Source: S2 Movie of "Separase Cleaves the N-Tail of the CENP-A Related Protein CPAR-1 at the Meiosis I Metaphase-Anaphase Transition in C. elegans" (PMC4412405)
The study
C. elegans has two proteins related to the centromeric histone CENP-A, HCP-3 and CPAR-1. The authors use live imaging of fluorescent fusions to study CPAR-1 during oocyte meiosis and early embryonic divisions.

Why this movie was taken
It follows CPAR-1 in a living oocyte during meiosis I; a separate movie shows GFP::HCP-3 for comparison. The strain (OD416) carries a single-copy transgene with GFP fused to the N-terminus of CPAR-1, under its own 5' and 3' UTRs, plus mCherry::H2b, which labels the chromosomes. No mutation or RNAi treatment is described for this movie. Left panel: mCherry::H2b. Right panel: GFP::CPAR-1, same field, both shown in grey. Anterior is left. Each frame is a maximum projection of 5 planes, 2 µm apart (8 µm in total), taken every 20 s. Each panel is 13.1 x 13.1 µm. No clock is visible in the first and last frames.

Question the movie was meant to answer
Where is the GFP::CPAR-1 signal relative to the chromosomes during meiosis I, and does its location or brightness change over time?

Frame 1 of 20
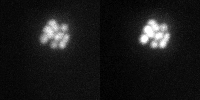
This is a fertilised or about-to-be-fertilised *C. elegans* oocyte in meiosis I, when six bivalents, each a pair of homologs joined by a crossover and cohesin, gather on a small spindle that lacks centrosomes. From other work, the chromosomes are holocentric, with cup-shaped kinetochores around each bivalent half. At anaphase I, the APC/C frees separase to cut cohesin between the homologs, and one set goes to the first polar body. Meiotic segregation in worms is unusual in not requiring CENP-A, so what a CENP-A relative does here is an open question.

The bivalents are still together, in a cluster about 4 µm across with no gap dividing two sets, so the oocyte is before anaphase, probably in prometaphase or metaphase I. Mcherry::H2b shows more lobes than six bivalents, probably because the two homologs of some are resolved, while others overlap in projection. GFP::CPAR-1 sits on every chromosome body that H2b marks, with little signal in the cytoplasm; it is broad rather than confined to bivalent rims, though saturation and projection could hide finer pattern. It is brighter on some bodies than others. Because GFP is on the N-terminus, later loss could mean CPAR-1 leaves chromatin, is degraded, or loses its tagged tail.

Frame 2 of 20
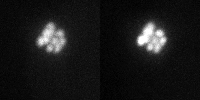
The bivalents are still together but are rearranging within the cluster, as expected while the acentrosomal spindle is still aligning or turning them. In 20 s, mCherry::H2b shows several bodies on one side drawing into an elongated bar, while the others form a looser rosette beside it. The cluster as a whole stays about 4 µm across and drifts by roughly 0.7 µm. Microtubules sliding along the bivalents probably drive this, although rotation of the whole spindle, or the oocyte moving in the uterus, would also change which bodies overlap in projection. The notch between bar and rosette is not convincing anaphase, because the two groups still touch and are not matching sets.

GFP::CPAR-1 moves with the H2b-marked chromosomes and stays on all of them, as expected for a chromatin-bound protein. It is dimmer in the middle of the rosette and strongest in the bar, but H2b follows much the same pattern, so changed overlap or depth explains this better than selective CPAR-1 loss.

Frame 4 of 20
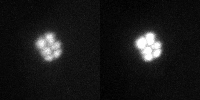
The six bivalents are packing into a tighter, more orderly group, consistent with congression towards a metaphase I plate. Over 40 s the bar resolves into two rounded bodies and the notch beside it closes, which supports the earlier reading that it was not anaphase. Mcherry::H2b now shows about six main bodies, as expected if most are single bivalents. From other work, a worm metaphase I plate seen along the spindle axis forms such a rosette, so the spindle is probably viewed nearly end-on. The cluster also moves about 1 µm, from spindle movement or shifting of the oocyte.

GFP::CPAR-1 still covers each chromosome body, with dark gaps between neighbours and little cytoplasmic signal. It looks brighter than H2b would predict, especially on the formerly dim bodies. Recruitment within 40 s is possible, but changed depth or focus is simpler, and saturation prevents measuring it. Nothing suggests CPAR-1 loss before anaphase.

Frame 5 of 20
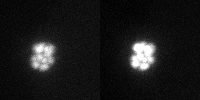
The bivalents are still joined in one group but have not settled into a stable plate. In 20 s the six-body rosette gives way to a more crowded outline of about eight lobes, with a ring of smaller bodies next to a denser, partly fused pair or trio and a waist on one side. The cluster keeps its roughly 4 µm length while moving about 1.5 µm, so the chromosomes are being carried and turned together rather than pulled apart. Tilting of the spindle would explain this, by bringing homologs of some bivalents into separate view and stacking others, but continued congression is also possible. This weakens the earlier reading of an orderly plate seen end-on. The waist is not anaphase, since the two parts touch and are unequal.

GFP::CPAR-1 remains on all the H2b-marked bodies and is most intense where H2b is also brightest, so overlap probably explains the fused, saturated area. There is no sign of CPAR-1 leaving the chromosomes.

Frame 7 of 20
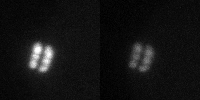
The oocyte reaches the metaphase-to-anaphase I transition, and GFP leaves the chromosomes as it does so. The tilted cluster first resolves into two parallel rows, as if the bivalents had turned side-on with homologs facing opposite poles. This supports the tilting read earlier, and probably reflects the spindle rotation known to precede anaphase. At that point GFP::CPAR-1 is still intense on both rows. Twenty seconds later the rows have parted only from about 1.3 to 1.4 µm centre to centre, yet GFP has fallen by about two thirds on both.

Mcherry::H2b stays bright, so lost chromatin or focus cannot explain the drop, and bleaching would not be so abrupt. Separase becoming active to cut cohesin would fit this timing: in other work on worm oocytes it enters the region between the homologs within about 10 s of anaphase onset [PMC10760073]. It might also cut CPAR-1's tail and free the GFP. As the chromosomes lose GFP, the cytoplasm away from them brightens by roughly a tenth in the GFP channel and not in H2b. The change is slight, but it is what release of tagged protein, whole or cut, would produce, and it fits less well with destruction on the chromosomes. Faint GFP persists along both sets.

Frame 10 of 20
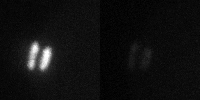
The homologs have entered anaphase I but are still separating slowly, while GFP::CPAR-1 is almost completely lost from both sets. Over 60 s the two rows move only from about 1.4 to 1.65 µm apart, mostly in the first 20 s, and within each row the chromosomes merge into a smoother bar, probably because they pack side by side. GFP falls steeply in the first 20 s, drops a little more in the next, then nearly levels off just above background. Loss thus accompanies the first slight parting of the homologs, so it looks tied to the anaphase trigger rather than to arrival at the poles.

Mcherry::H2b stays bright on both sets, and a steep fall followed by a near plateau argues further against steady bleaching. The slight GFP rise in the cytoplasm fades again over this minute, as it would if a small released pool spread through the large oocyte. This speed suits proteolysis, such as separase cutting the N-terminal tail, but rapid eviction would look the same, since GFP cannot report whether CPAR-1's histone part remains. The faint remainder may be uncut protein or bleed-through from mCherry; it looks slightly stronger on the posterior set, but that set also lies over brighter cytoplasm.

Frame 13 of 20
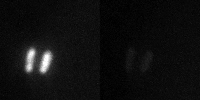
The homologous chromosomes, now fully split into two sets, part faster while the chromatin stays almost free of GFP::CPAR-1. The sets hold near 1.7 µm for about 20 s, then gain about 0.15 µm in each of the next two intervals to reach 2.0 µm centre to centre. They stay roughly parallel, and no H2b-marked chromatin lags or bridges the gap, so homolog linkages appear resolved. In other work on worm oocytes, central spindle microtubules push the chromosomes apart [PMC5684144], though another study favours movement along lateral microtubule bundles [PMC4481507]; neither is labelled here. The anterior set moves outward more. It lies at the oocyte's faint anterior edge, where the cytoplasmic background of both markers drops, so it is probably the set headed for the polar body, although the whole spindle also drifts by about half a micron.

GFP::CPAR-1 does not recover and declines only slowly, so faster separation begins about a minute after most of the loss. The residue still follows H2b, which keeps bleed-through or a small uncut pool plausible. The plateau cannot distinguish tail cleavage from eviction.

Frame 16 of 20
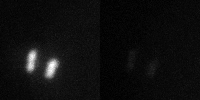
Anaphase I is now in a steady separation phase, with the two homolog sets parting by about 0.25 µm every 20 s, from roughly 2.0 to 2.8 µm centre to centre. In other work on worm oocytes, a distance near 2.5 µm marks the switch from an anaphase A-like to an anaphase B-like phase [PMC5684144], but the pace here shows no break there. Almost all of the movement is the posterior set travelling toward the posterior and sliding sideways, while the anterior set barely moves. Microtubules between the sets probably still push them apart. The anterior set stays at the oocyte's faint anterior edge, perhaps held by the cortex, so its position, more than its movement, suggests that it will enter the polar body. The sideways offset suggests that the spindle is tilting or being carried by cytoplasmic flow. The posterior set also shortens slightly, from tighter packing or tilt.

GFP::CPAR-1 shows no recovery: only a trace follows the H2b-marked chromatin on both sets. Whatever removed the GFP at anaphase onset is not reversed during this phase, so rapid reloading of intact tagged protein is unlikely.

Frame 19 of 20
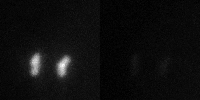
The homolog sets keep separating in anaphase I at about 0.3 µm every 20 s, from roughly 2.8 to 3.6 µm centre to centre, with no lagging H2b-marked chromatin between them. This steady rate fits continued elongation of the microtubules between the sets, though those are unlabelled. The sideways offset between the sets shrinks from about 1 to 0.2 µm, so they come to face each other again, probably because the spindle swings. The anterior set swings sideways by almost 1 µm and then halfway back, and ends about 0.5 µm farther posterior, following its partner. It is therefore not held at a fixed site, although the oocyte edge beside it also seems to shift, so it may move with the cortex. The posterior set ends bent, perhaps as its chromosomes spread or tilt. No polar body is identifiable yet.

The trace of GFP::CPAR-1 fades further but still follows both sets. Mcherry::H2b dims as well, so bleaching or a depth change could explain this, and bleed-through remains plausible. A second CPAR-1 removal step need not be invoked, and there is no reloading of tagged protein.

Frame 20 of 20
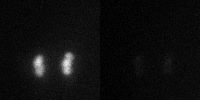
The two homolog sets gain little distance over this last 20 s, less than 0.1 µm, and end about 3.7 µm apart centre to centre, while both travel about 0.5 µm toward the posterior. Moving together, they are probably carried by the spindle, cytoplasmic flow or a shift of the whole oocyte. Elongation between them may be slowing late in anaphase I, but tilt into depth could hide a further gain, and one interval cannot tell these apart. The posterior set straightens, so its earlier bend was probably tilt or a passing rearrangement. Both mCherry::H2b-marked sets remain compact, and no polar body has visibly formed.

GFP::CPAR-1 remains a barely detectable trace on both sets. Tagged protein thus covers the bivalents until anaphase onset, almost disappears from both homolog sets within about 40 s, and does not return in the roughly 4 min that follow. The paper's companion movies favour cleavage of the N-terminal tail: CPAR-1 with GFP at the C-terminus keeps its signal on both sets through anaphase I, and so does GFP::CPAR-1 with two residues, E68 and R71, changed in an ExxR motif of the kind separase cuts. The rest of CPAR-1 therefore probably stays on the chromosomes. A later paper credits this study with showing that separase cuts CPAR-1 [PMC9577544], though separase itself is not imaged here.

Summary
In this worm oocyte, six holocentric bivalents gather on an acentrosomal spindle, then homologs separate when, as known from other work, separase cuts cohesin between them. From 0 to 80 s the bivalents rearrange within one cluster, with GFP::CPAR-1 on all of them. By 100 s they form two parallel rows about 1.3 µm apart, probably after the spindle turns side-on, and GFP is still intense. By 120 s, with the rows about 1.4 µm apart, GFP has fallen by two thirds; almost nine tenths is gone by 140 s, while mCherry::H2b stays bright and cytoplasmic GFP rises briefly and slightly. The homolog sets then move little, reaching about 1.65 µm at 180 s, speed up from about 200 s, and part at 0.7-0.9 µm/min to 3.6 µm by 360 s, probably pushed by unlabelled microtubules between them. The anterior set lies at the oocyte's faint anterior edge, so it is probably the polar body set. At 380 s separation has slowed, at 3.7 µm, and no polar body is identifiable. Tagged CPAR-1 does not return. The abrupt loss links CPAR-1 to the anaphase trigger, but the trigger itself is not imaged.

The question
The movie clearly answers where the GFP is and whether it changes. GFP::CPAR-1 covers the H2b-marked chromosomes before anaphase, with little cytoplasmic signal (frames 1-6). It drops sharply and about equally on both homolog sets at anaphase onset (frames 6-8), leaving a trace that follows H2b and could be uncut protein or bleed-through (frames 9-20). Persistent H2b argues against chromatin or focus loss, and the steep fall then near plateau against bleaching. Alone, the movie answers only partly what happens to CPAR-1, since N-terminal cleavage and eviction would look alike. The companion movies favour cleavage: the chromosomes keep their signal when GFP is on CPAR-1's C-terminus, or when E68 and R71 are changed in GFP::CPAR-1, and GFP::HCP-3 fades only gradually. Saturation and projection limit finer localisation, exact levels and any comparison between bivalents. This is one oocyte.

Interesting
1. GFP loss accompanies the first 0.3 µm of homolog separation, precedes most of the movement and is similar on both sets. One activity at anaphase onset probably acts on all chromosomes; separase cutting the tail is well supported by the companion movies and reported for this protein [PMC9577544]. The timing is firm to 20 s. Imaging GFP::CPAR-1 with tagged separase or cohesin every second or two, and with separase depleted, would show whether the tail and cohesin are cut together.

2. Cytoplasmic GFP rises by roughly a tenth as the chromosomes lose it, then fades within about 40 s, while cytoplasmic H2b does not rise. The released tail may be spreading through the oocyte. I am only moderately sure, because the change is small and brief. Faster, unsaturated imaging of the whole oocyte would test it.

3. Homologs nearly stall near 1.6-1.7 µm before separating steadily. This could mark a change from initial release to pushing by central microtubules, but it may be particular to this oocyte or to tilt: the C-terminal-tag and mutant companion movies pass through these distances without a pause, and other work places the anaphase A-to-B switch later, near 2.5 µm [PMC5684144]. Tubulin imaging in three dimensions, in more oocytes, would test it.

